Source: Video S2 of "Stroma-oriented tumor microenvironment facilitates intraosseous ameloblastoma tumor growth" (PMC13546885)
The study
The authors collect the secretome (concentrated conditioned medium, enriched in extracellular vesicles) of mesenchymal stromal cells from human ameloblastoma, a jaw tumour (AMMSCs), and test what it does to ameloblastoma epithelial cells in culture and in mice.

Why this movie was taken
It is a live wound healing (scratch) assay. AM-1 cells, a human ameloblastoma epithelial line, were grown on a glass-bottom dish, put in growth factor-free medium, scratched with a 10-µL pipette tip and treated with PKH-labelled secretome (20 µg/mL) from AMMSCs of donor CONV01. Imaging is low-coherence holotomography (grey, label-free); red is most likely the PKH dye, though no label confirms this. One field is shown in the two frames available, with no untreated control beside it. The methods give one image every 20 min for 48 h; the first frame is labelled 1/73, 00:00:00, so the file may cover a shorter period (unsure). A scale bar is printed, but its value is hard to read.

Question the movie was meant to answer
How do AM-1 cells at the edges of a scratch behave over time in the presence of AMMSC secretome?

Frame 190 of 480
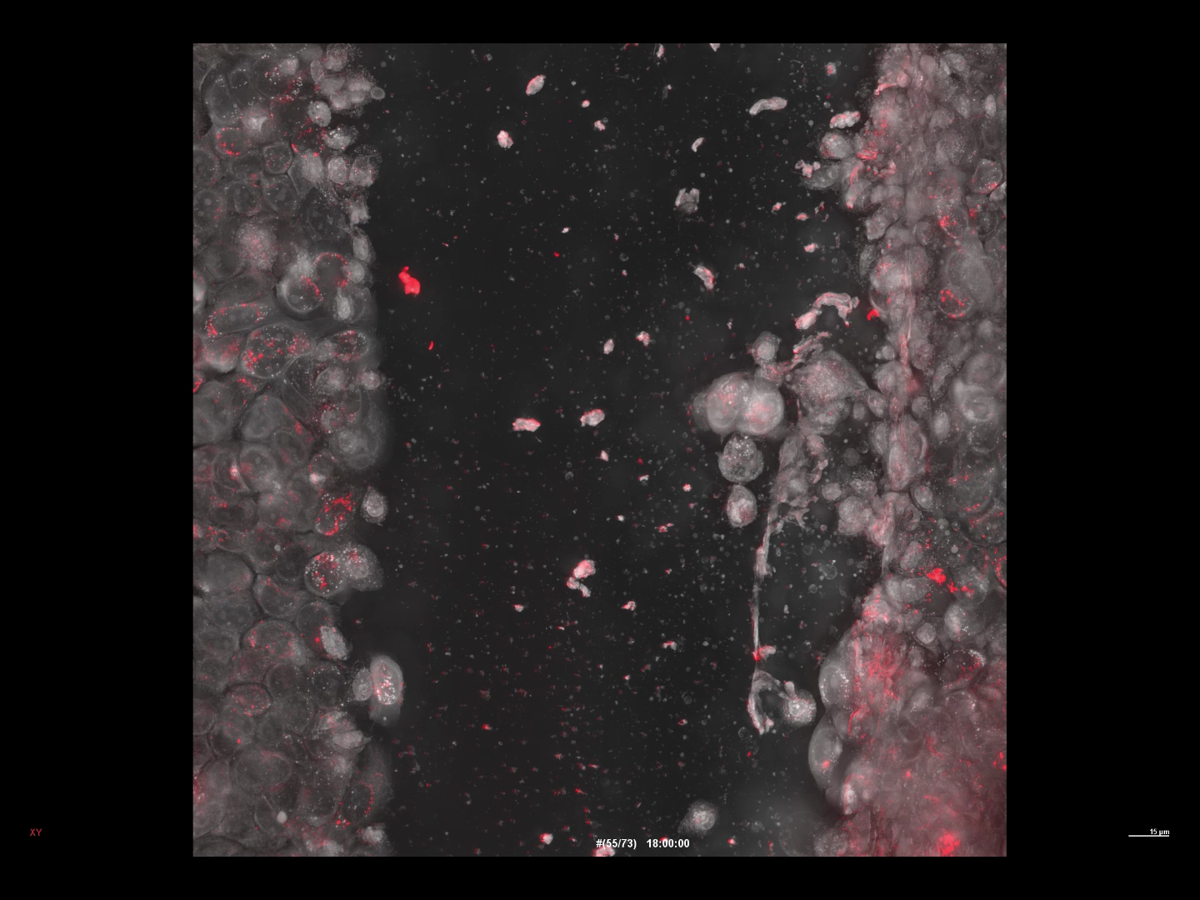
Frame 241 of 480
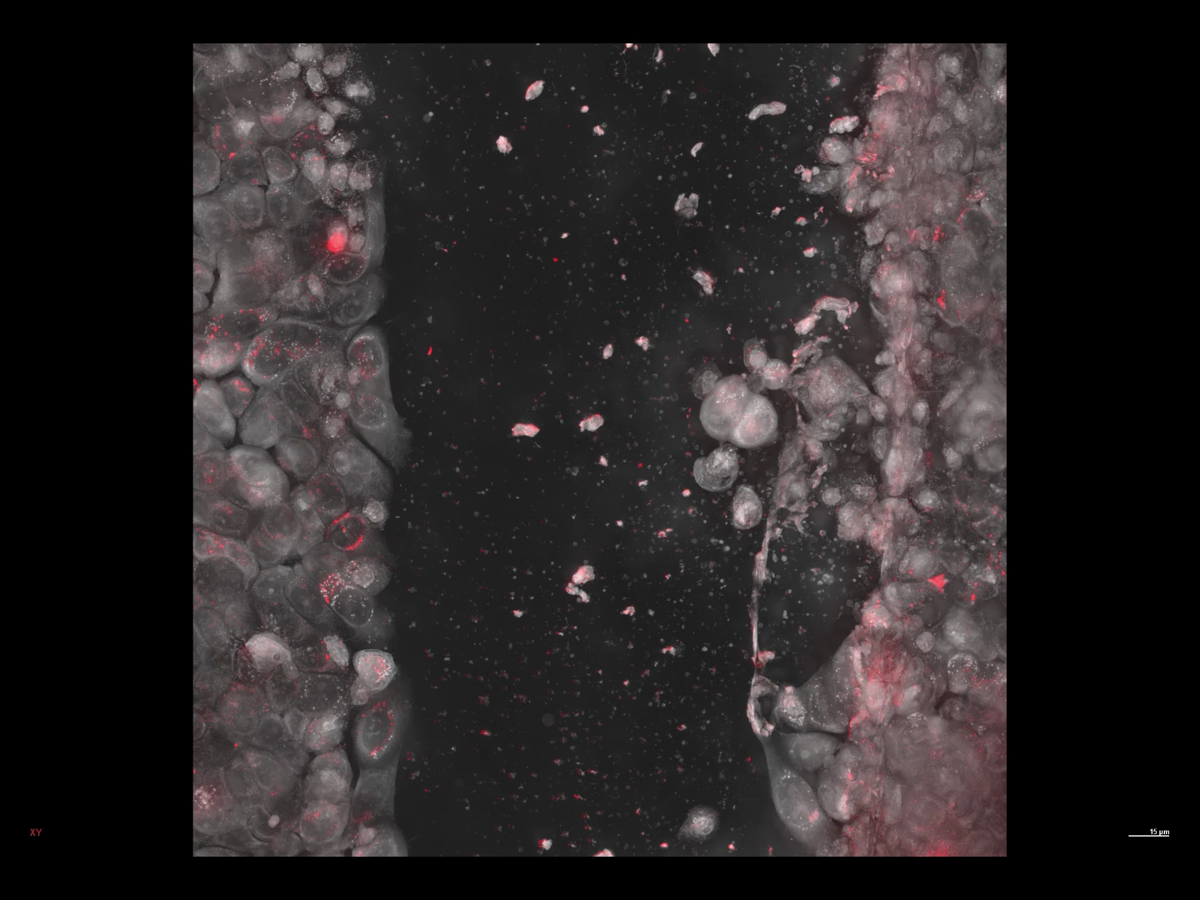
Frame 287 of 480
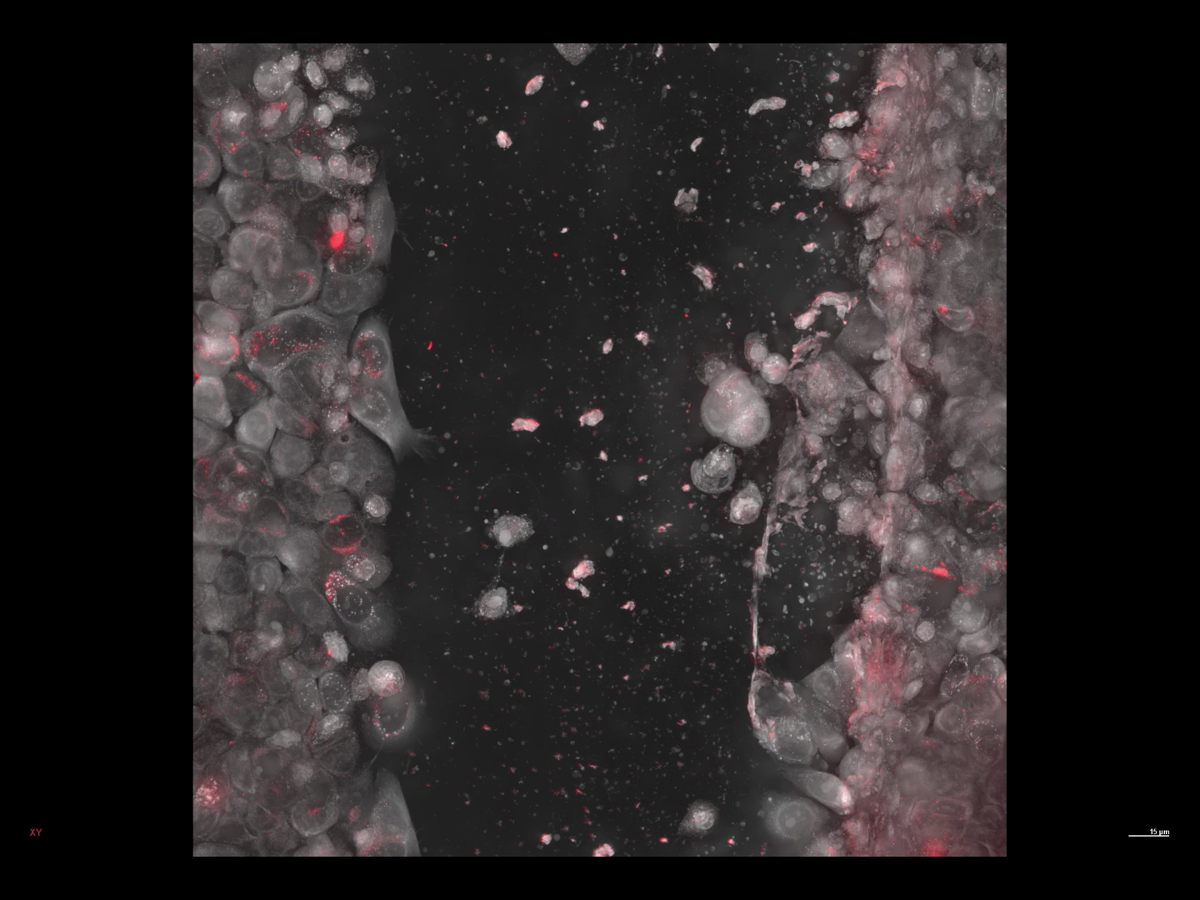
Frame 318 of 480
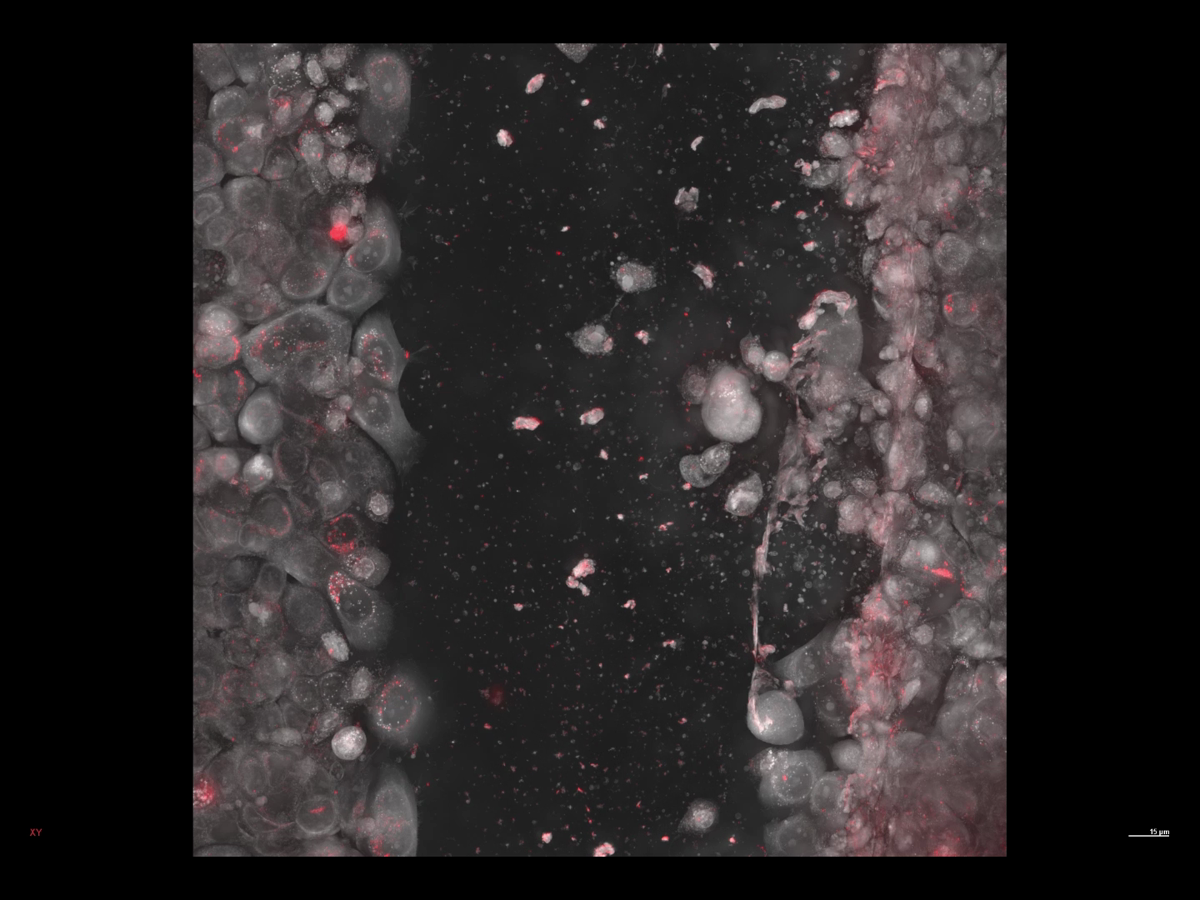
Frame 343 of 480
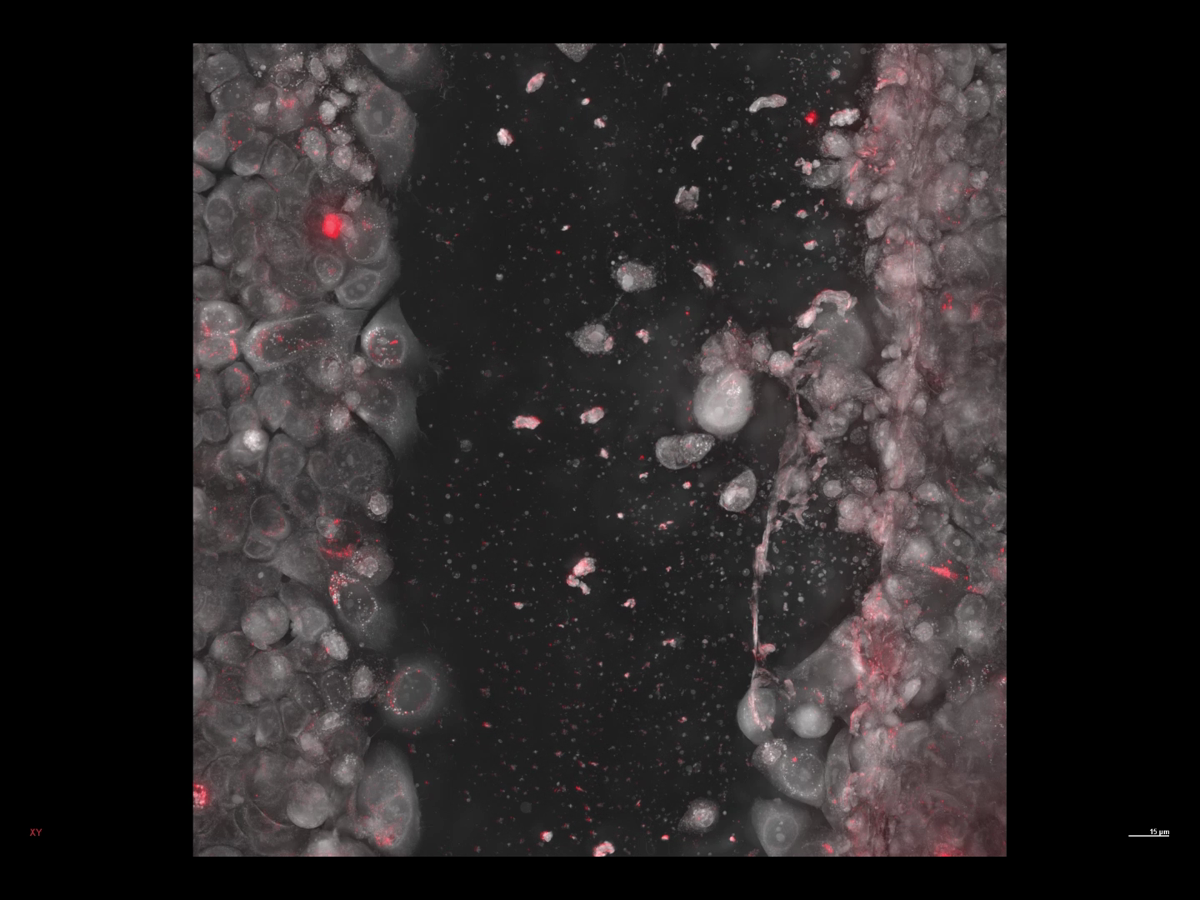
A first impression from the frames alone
AM-1 cells use a suspended strand as a foothold while the nearby ridge does not advance. Smooth lobes leave the heap, reach the strand-end body by frame 205, and form a bridge that is lost and regained (frames 219-287). Cells there acquire concave, taut-looking edges, round, divide and respread (frames 315-397), and one stretches along the strand at frame 479. Spreading on this side is concentrated at the strand's ends. Concave free edges suggest contractile tension between discrete anchors. This points to anchorage limiting closure more than a lack of motility, although proximity to the heap could also explain the site.

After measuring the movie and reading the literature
Cells cling to a strand in a scratch
In one scratch made through jaw-tumour cells, cells leaving the damaged edge repeatedly cling to a leftover strand, which shifts very slightly late in the movie, but neighbouring cells from the same edge spread beside it without touching it, so the strand looks like an optional perch rather than something they need.

The tests that the claim needs most, cutting the strand, staining it and repeating on bare glass, cannot be run on a movie. The one that can, whether cells from the same heap spread without the strand, came out against the claim. In 12 panels sampled from frame 208 to 479, a front-row cell with no visible strand contact lies below the strand in 10, spread out in 8; a cell touching the strand or its end is present in all 12 (by eye, repeated views of few cells). The strand-free left margin also creeps forward.

The observation itself is real. Cells leave the heap, reach the hook-shaped strand end by 198-208, partly let go, return by 241-274, round up there in pairs that look like divisions, and one stays wrapped on the hook at 369-465. A second sail spans strand and heap at 416-462 and a cell lies along the strand at the end. The ridge front does not advance (818 px at frames 1 and 462).

I tried to test tension. The strand is steady in 107 of 107 timepoints before frame 410, including 61 with cells at the hook. During the 12 sail timepoints it is displaced towards the heap by 0.5 px or more in 12, 12 and 7 of 12 by three measures, falling to 9, 8 and 5 of 12 once the upper strand's own movement is subtracted, a mean of 0.14-0.28 µm. Cell brightness does not imitate this. The shift I first read as springing back at 465 does not hold: one measure disagrees, a similar dip occurs at 476, and the largest shift comes at 472, after the sail cell has rounded. So a small late shift is seen; pulling is untested.

Concave edges fit tension but do not show it. The ridge is made of small, blebby, little-changing bodies, so crushed cells explain its stillness at least as well as missing anchors; there is no viability stain.

The other movie has no scratch. The paper uses this video for faster migration only; Figs S2 and S4 show wound areas at low magnification, and Fig 1 could not be opened. Cell sheets stretched between anchors (PMC4309897) and cells deflecting fibres (PMC7374753) are known. What remains is a single incidental case, plus a caution that debris and crushed margins make scratch edges unequal (inference). Timing after frame 240 is unlabelled, past a splice.

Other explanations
1. Proximity: the heap is the nearest source of live cells and the strand end lies beside it. About 60% as the reason for the site. For: strand-free spreading from the same heap. Against: prolonged wrapping of the hook and a cell along the strand.
2. The still ridge is crushed or dead margin. About 60%, compatible with 1. For: static front, low activity, small blebby bodies. Against: no viability stain; a spread cell does appear near y250-300 by bright debris at the upper strand end from about 287.
3. Anchorage limits closure (reader): about 10%. For: spreading at both strand ends. Against: counts above.
4. Strand shift is an imaging artefact or passive creep, not pulling: about 40%. For: sub-pixel after correction, control row moves too, left edge only 5 of 12 after correction, nub tracking failed. Against: 0 of 107 earlier timepoints; added cell brightness imitates at most 0.04 px.
5. Secretome effect: cannot tell, no vehicle movie.

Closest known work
Nearest: PMC4309897 (passages opened). Keratinocytes close non-adherent gaps with a suspended sheet under actomyosin tension; it cites earlier epithelial bridges between matrix lines. Same: concave sheets between anchors. Differs: patterned gaps, traction measured; here the anchor is scratch debris and cells also spread without it.
PMC7374753 (passages opened): fibroblastic cells bridge to a neighbouring suspended fibre and deflect it; force called only from 2 µm. Same: bridging and inward shift. Differs: engineered fibres; our shift is under 0.4 µm.
PMC3167843 (passages opened): separates free space from damage; added lysate inhibited movement. Same: damaged margin may hinder movement. Differs: no strand.
PMC6122981, PMC7423972, PMC12527913: search abstracts only, not opened.
Left as new: only that AM-1 cells do this on debris in a scratch, once.

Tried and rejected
Spring-back when the sail cell rounds at 465: withdrawn, since the third measure disagrees and a similar dip at 476 has no such rounding. Phase correlation of strand windows: windows contaminated by cells. Intensity fronts below y640: halo and strand taken as front. Red-nub tracking: centroid jumps as mask fades. Left edge in rows 595-610: SD 0.61 px. Anchorage as limiting factor: rejected on strand-free cells.

